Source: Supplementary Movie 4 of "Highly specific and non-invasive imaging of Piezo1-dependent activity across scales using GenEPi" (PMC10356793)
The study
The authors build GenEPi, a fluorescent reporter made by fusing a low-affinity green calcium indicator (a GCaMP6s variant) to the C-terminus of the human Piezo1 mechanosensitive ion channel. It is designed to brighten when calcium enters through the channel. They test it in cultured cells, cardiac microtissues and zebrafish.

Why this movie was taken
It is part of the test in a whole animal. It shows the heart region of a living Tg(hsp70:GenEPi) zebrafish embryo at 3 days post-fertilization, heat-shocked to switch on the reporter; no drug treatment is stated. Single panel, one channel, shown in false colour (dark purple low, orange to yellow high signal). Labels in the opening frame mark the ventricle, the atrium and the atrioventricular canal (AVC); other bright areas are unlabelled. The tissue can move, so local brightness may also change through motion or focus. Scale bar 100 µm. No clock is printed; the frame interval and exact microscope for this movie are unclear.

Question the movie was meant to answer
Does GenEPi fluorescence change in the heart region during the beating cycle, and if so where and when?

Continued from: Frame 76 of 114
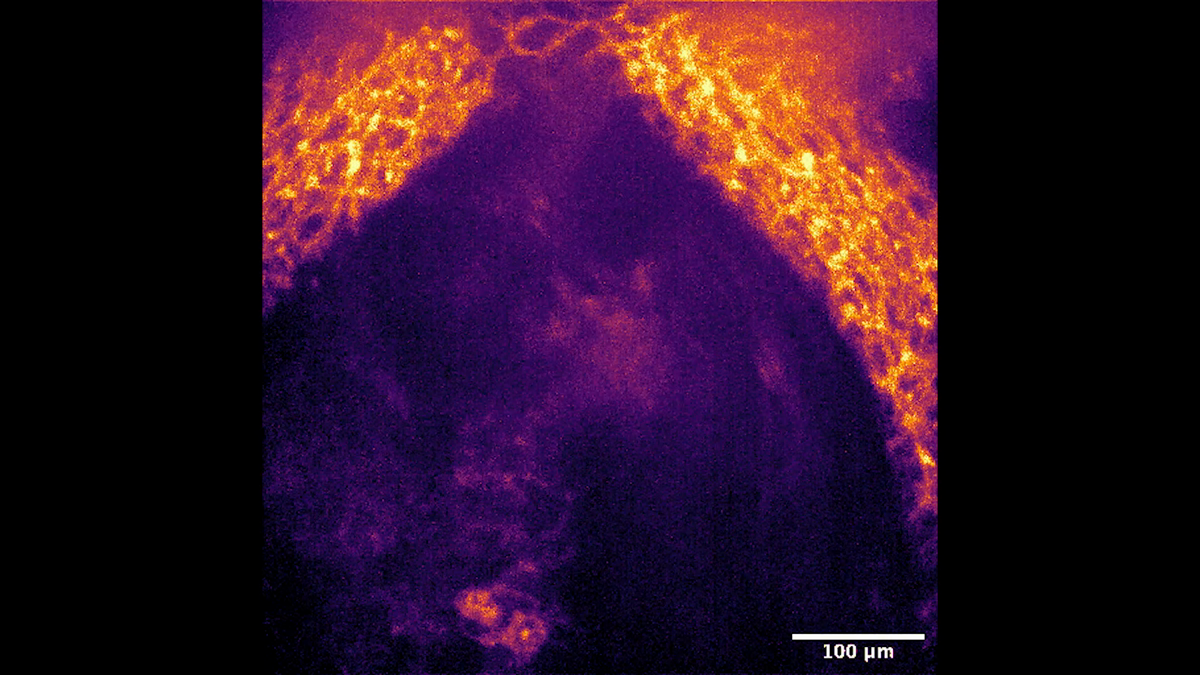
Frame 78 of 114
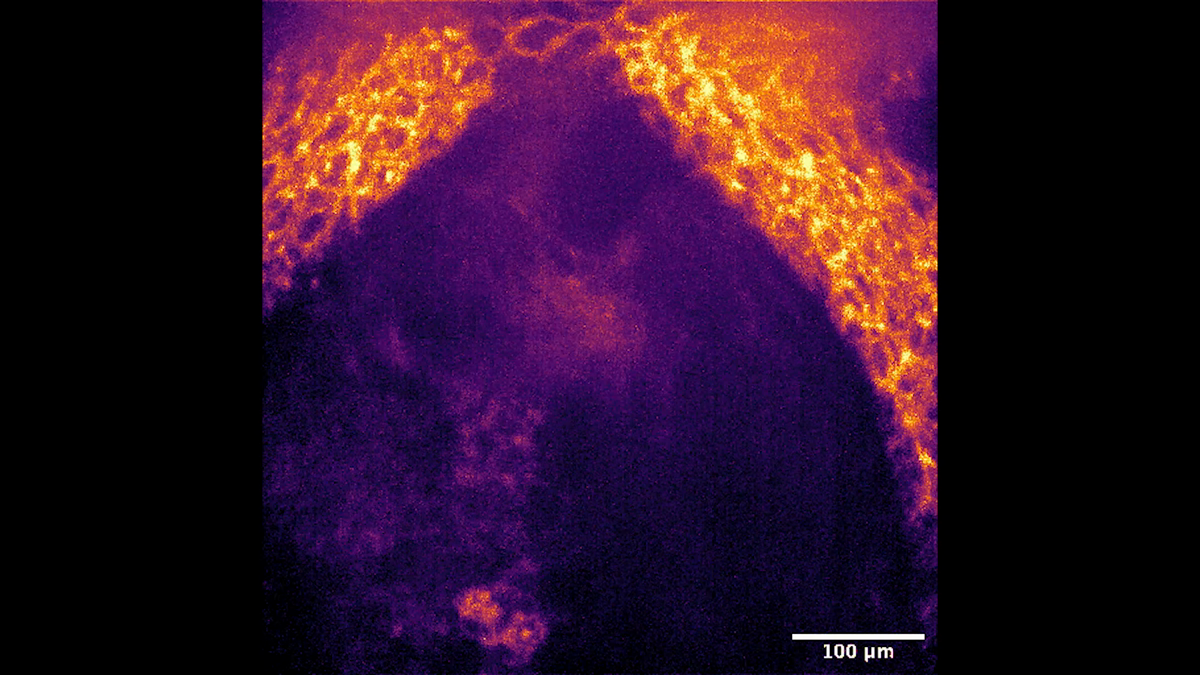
The heart passes from atrial to ventricular contraction, in the same images as frames 42 to 45. The sliver along the ventricle's outer wall moves inward by nearly 40 µm, mostly in the second step, as expected when stretched wall begins to shorten. Haze spreads into the lumen but does not fill it, so ejection may only be starting. The atrial wall spindle edges inward and then disappears.

The AVC turns toward the ventricle together with the sliver, moving 20–25 µm and also faster in the second step. Its broad GenEPi patch gathers into an oblique body and brightens by about a tenth, while the smaller patch dims as it continues to move with the atrial wall. Piezo1-linked calcium entry could be rising with load, but compacted tissue would also raise the signal. The sliver and the speckled tissue outside the chambers sharpen at the same time, so shape or focus changes accompany this phase.

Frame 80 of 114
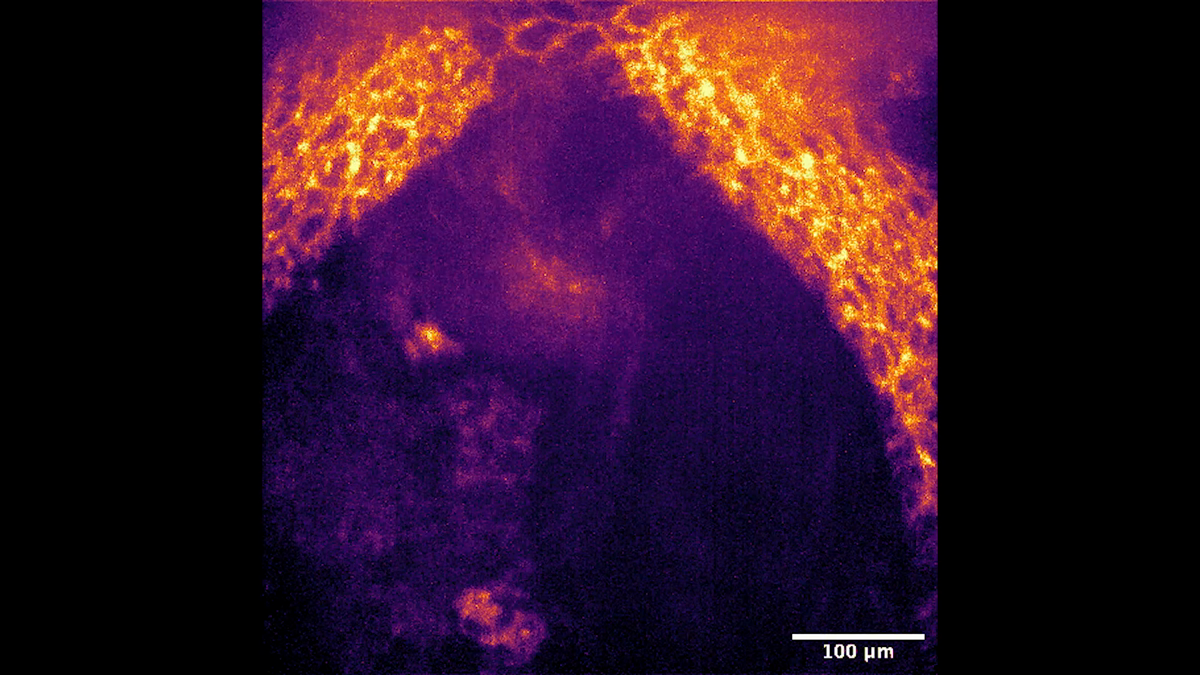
The ventricle contracts, in the same images as frames 45 to 47, closing the third showing of the one recorded beat. Haze replaces its dark lumen in the first step, and the AVC is pulled roughly 25–40 µm toward the ventricle at a steady pace. A faint line, probably atrial wall, emerges behind the canal and lengthens, consistent with the shortening ventricle drawing out the atrium so that it can refill.

The AVC's broad GenEPi patch tightens into an oblique body and reaches the highest level of the beat, about 15% above the start of the interval. Small bright points, perhaps individual cells or wall folds, stand out in its core by the second step. Systolic load could be raising Piezo1-linked calcium entry there, but compaction or sharper focus would also reveal such points.

The edge cluster appears complete in one step, then moves about 20 µm with little change in brightness, while the separate wall sliver persists beside it. This favours entry into focus over a calcium rise.

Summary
The 3-day zebrafish heart pumps blood from atrium to ventricle through the AVC, where strong flow and wall strain could open Piezo1 and let GenEPi report the calcium that enters. The opening, through frame 31, is one held image. The movie then shows a single recorded beat of 16 distinct images (frames 31–47, with 44 repeating 43) and replays it from frames 48, 64, 81 and 98, down to identical grain; real time is unknown. In that beat the ventricle ends contraction by about 36, relaxes at 37 and opens a lumen at 38. The atrium contracts over about 38–43, gathering its wall beside the AVC. Control passes to the ventricle around 43–45, and it contracts from 46, pulling the AVC toward itself and running into the opening scene. AVC signal is lowest at 38, climbs through atrial contraction, peaks in early ventricular contraction at 47, then fans out and declines. Flanking cells stay within a few percent. The phases are inferred from wall movement.

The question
Partly. GenEPi fluorescence changes through the beat at the AVC and across the ventricle. The brightest AVC tissue rises about 1.8-fold in display brightness from its low in early filling (38) to its peak in early ventricular contraction (47), then falls over 31–38 of the same cycle. The timing rests on one beat: the replays are not repeats. Nor does it show that Piezo1-linked calcium entry is the cause, because the AVC moves, compacts and changes focus at the same phases, and the rest of the heart brightens and dims almost in parallel. Bunching within the plane alone does not suffice, since signal summed over the heart region, leaving out the edge cluster, also falls by about a fifth around filling; tissue leaving the plane or less calcium could explain that. In other zebrafish work, single-channel signal in beating hearts varies with motion and focus, which is largely cancelled by a ratio (PMC8771564). Rapid change alone decides little, because lowered-affinity GCaMP6 variants can be fast (PMC5138832). Several recorded beats, a calcium-insensitive reference in the same cells, and Piezo1 block in the moving heart would help decide.

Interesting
First, canal signal peaks in early ventricular contraction, not during atrial inflow. If calcium contributes, closure and systolic load may matter more than inflow; if not, the peak marks the most compact tissue. My confidence in the timing within this beat is high, in the cause low. A ratiometric GenEPi with flow imaging could test it.

Second, the AVC shuttles tens of micrometres along the heart, toward the ventricle in systole while atrial wall lines lengthen (45–47, then 31–36). The ventricle may help refill the atrium by drawing it out. I am fairly sure of the motion, less of its function. Fast volumetric imaging with tracked blood cells could test it.

Third, two bright structures show how easily motion mimics a response. A cluster at the ventricle's edge appears complete in one step (46) beside a separate wall sliver; it may be epicardial, pericardial or muscle cells entering focus. And the smaller of two AVC patches (40–42), which might look like tissue facing the larger across the canal, stays with the atrial wall through 47 and the replay's start, so it is more likely the atrial shoulder of the canal. Both identities are guesses. Lineage reporters for endocardium and epicardium, with a second-colour reference, would test them.

